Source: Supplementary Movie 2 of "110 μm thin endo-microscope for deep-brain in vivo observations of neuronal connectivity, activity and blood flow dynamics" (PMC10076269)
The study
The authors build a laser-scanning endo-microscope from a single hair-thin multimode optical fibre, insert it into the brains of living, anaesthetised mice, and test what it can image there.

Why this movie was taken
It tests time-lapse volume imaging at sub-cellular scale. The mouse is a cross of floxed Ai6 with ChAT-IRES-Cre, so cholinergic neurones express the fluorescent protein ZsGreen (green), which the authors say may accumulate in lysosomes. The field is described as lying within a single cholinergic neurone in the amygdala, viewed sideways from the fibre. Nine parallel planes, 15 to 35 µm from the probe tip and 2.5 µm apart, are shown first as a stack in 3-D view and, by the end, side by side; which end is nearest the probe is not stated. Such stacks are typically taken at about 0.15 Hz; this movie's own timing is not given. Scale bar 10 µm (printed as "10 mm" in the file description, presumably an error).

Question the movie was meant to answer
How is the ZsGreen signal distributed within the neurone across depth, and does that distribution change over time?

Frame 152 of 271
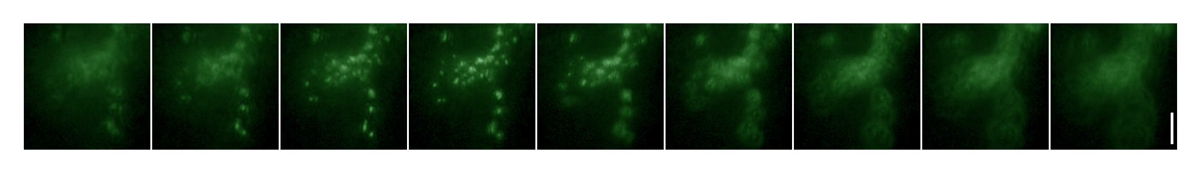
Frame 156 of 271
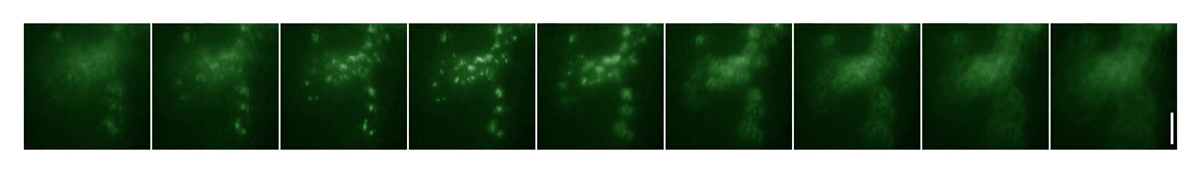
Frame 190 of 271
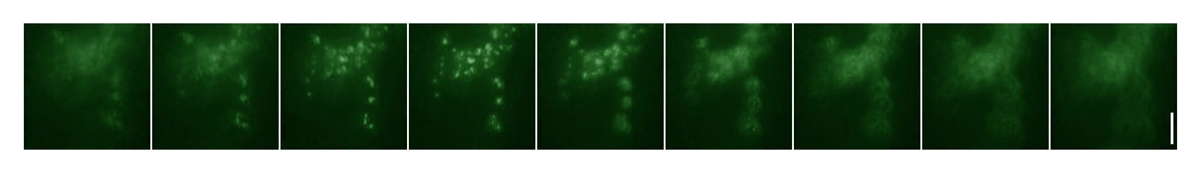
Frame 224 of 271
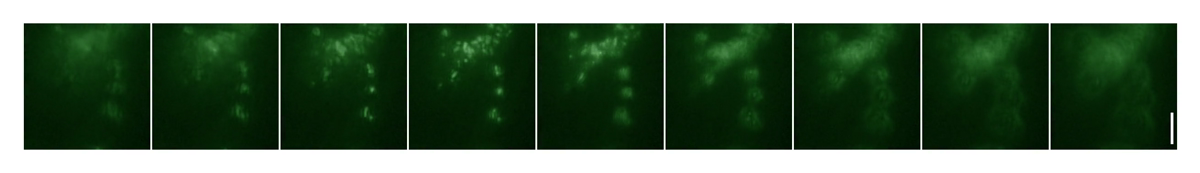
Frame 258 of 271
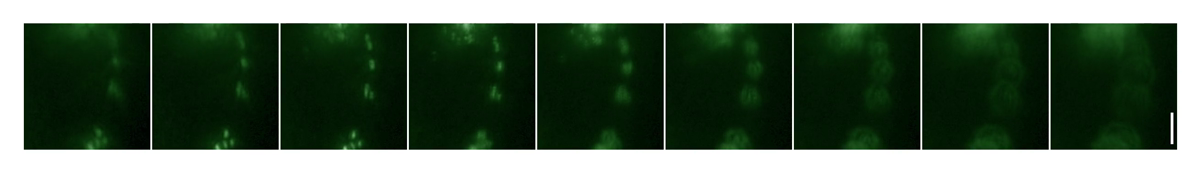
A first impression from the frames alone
A compartment runs 7-8 µm into the soma in uneven steps while its neighbours hardly move. Seen: a punctum that had kept its place advances about 3.5 µm in one stack, then in shorter steps with a pause, and merges with the soma's cluster after four stacks; neighbours shift by about 1 µm or less. This falls in the quietest part of the drift, so it is the run least open to a mechanical explanation. Inference: stop-and-go inward transport, as expected of dynein-driven lysosomes. Merging may be docking or only overlap, because crowded puncta are not separable.

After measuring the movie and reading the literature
One bright dot steps inward through a neurone
In a living mouse brain, one glowing speck inside one nerve cell that had sat still travelled about 7.6 µm towards the cell's crowded centre in uneven steps with one pause, while the specks beside it stayed almost still.

The limits first: this is one punctum in one cell in one movie; its motor and identity are untested, and the claimed merger cannot be tested.

The cytoplasm is packed with bright ZsGreen puncta around a dark nucleus. Most keep their places relative to each other while the cell drifts slowly upward. The punctum picked out on the lower left flank behaves differently.

The movie cross-fades between stacks, which fall on every fourth frame. Using only those, the punctum was almost still from frame 172 to 188, then moved 3.25, 1.76, 0.19 and 2.5 µm in four successive intervals, 7.6 µm net. Meanwhile drift was 0.15-0.27 µm per stack, and 26-30 other puncta in its plane had median residual steps of 0.10-0.24 µm. Soma, left edge and neurite, registered separately, shifted no more than 0.21 µm. Drift cannot explain it.

Could separate puncta be fading in and out? The glide in frames 189-191 is only a fade, with nothing in between, and the spot lost 47% of its flux at the first step. Yet the lost and gained spots pair uniquely in this sparse region, four positions follow in sequence, and plane 4 stays brightest. The spot also lags between planes along its path in the three moving stacks but not in the pause. Against 211 offset changes from 27 other puncta, 4-10% are as large, so this is weak support. Scan order is not stated.

The ending is open. At frame 208 the punctum is not detected. I looked for a gain in the receiving region, but a synthetic spot would add 6 units where the region changes by up to 27 per stack. Docking, overlap, defocus and departure remain. Dynein is inferred from direction alone. A second bright spot may go about 3.7 µm outward and return, but drift was larger then and another link is possible. At the typical 0.15 Hz, mean speeds would be up to about 0.5 µm/s, lower bounds that identify no motor.

The paper says the puncta migrate and calls them possible lysosomes; Fig. 1l is one time point, and Figs 2 and S2 add no tracks. Intermittent endo-lysosomal transport is known in axons of living mouse cortex (PMC9718525) and in cultured cell bodies (PMC7247004). What remains is the place: a cell body deep in a living brain. It is ordinary organelle transport, well resolved. One plane above 1 Hz with a lysosome marker would settle speed, direction and docking.

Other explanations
1. Separate puncta fading and appearing by focus change (about 7%). For: the 47% flux fall at 192, and no positions seen between 188 and 192. Against: unique pairing of lost and gained spot, four positions in sequence, plane 4 always brightest; inter-plane lag, weakly.

2. Tissue drift or deformation (under 2%). Against: drift at most 0.27 µm per stack versus steps up to 3.25 µm.

3. Cross-fade artefact (under 1% for the run). It makes the apparent gliding in 189-191, but acquired stacks hold the new positions.

4. Diffusion (about 2-3%). Against: near-still for four intervals, then three long steps in similar directions (inference from n = 1).

5. Another motor, or bidirectional rather than dynein-led transport (about 40% for the motor reading). A bright spot at (49.6,46.5) in frame 216 seems to reach (43.4,56.3) by 220, about 3.7 µm outward, and (50.9,38.0) by 240. This second case (1 event) is not secure: drift was 0.3-1.1 µm per stack, and a faint spot at (44,60) in 216 offers a different link.

6. End of the run: docking, fusion, overlap, defocus or departure. Cannot tell; the intensity test has no power.

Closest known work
Nearest: PMC9718525 (opened), two-photon imaging of LAMP1- and RAB7-tagged organelles in thalamocortical axons in living mouse cortex; both directions, pauses, LAMP1 retrograde mean 1.48 µm/s. Same: stop-and-go endo-lysosomal transport in living brain. Left as new: one run inside a cell body, in the amygdala, with no organelle marker.

PMC7247004 (opened): lysosomes tracked in cell bodies of differentiating neural stem cells in culture; confined, diffusive and drifted stretches. Same: soma, intermittent. Differs: culture.

PMC8938451 (opened): RUFY3/4 couple endolysosomes to dynein-dynactin, driving them to the juxtanuclear area in non-neuronal cells and from axon to soma in hippocampal neurons. Mechanism only.

PMC10798506 (opened): review showing a ZsGreen cholinergic neurone in several focal planes; no motion in the passages read.

PMC11134632 (abstract only): autophagic vesicles in rat optic nerve in vivo; axons.

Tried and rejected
Cross-fade: rejected for the run, confirmed for the apparent gliding between stacks. Drift, global or local: rejected. Plane-specific fade timing: not supported, same curvature cycle in all nine panels. Intensity gain as a test of merging: dropped, because a synthetic spot (6 units) is smaller than the region's own changes. Inter-plane lag as decisive proof of motion: downgraded to weak support, since 4-10% of control offset changes are as large. Repeat in other movies: not possible.

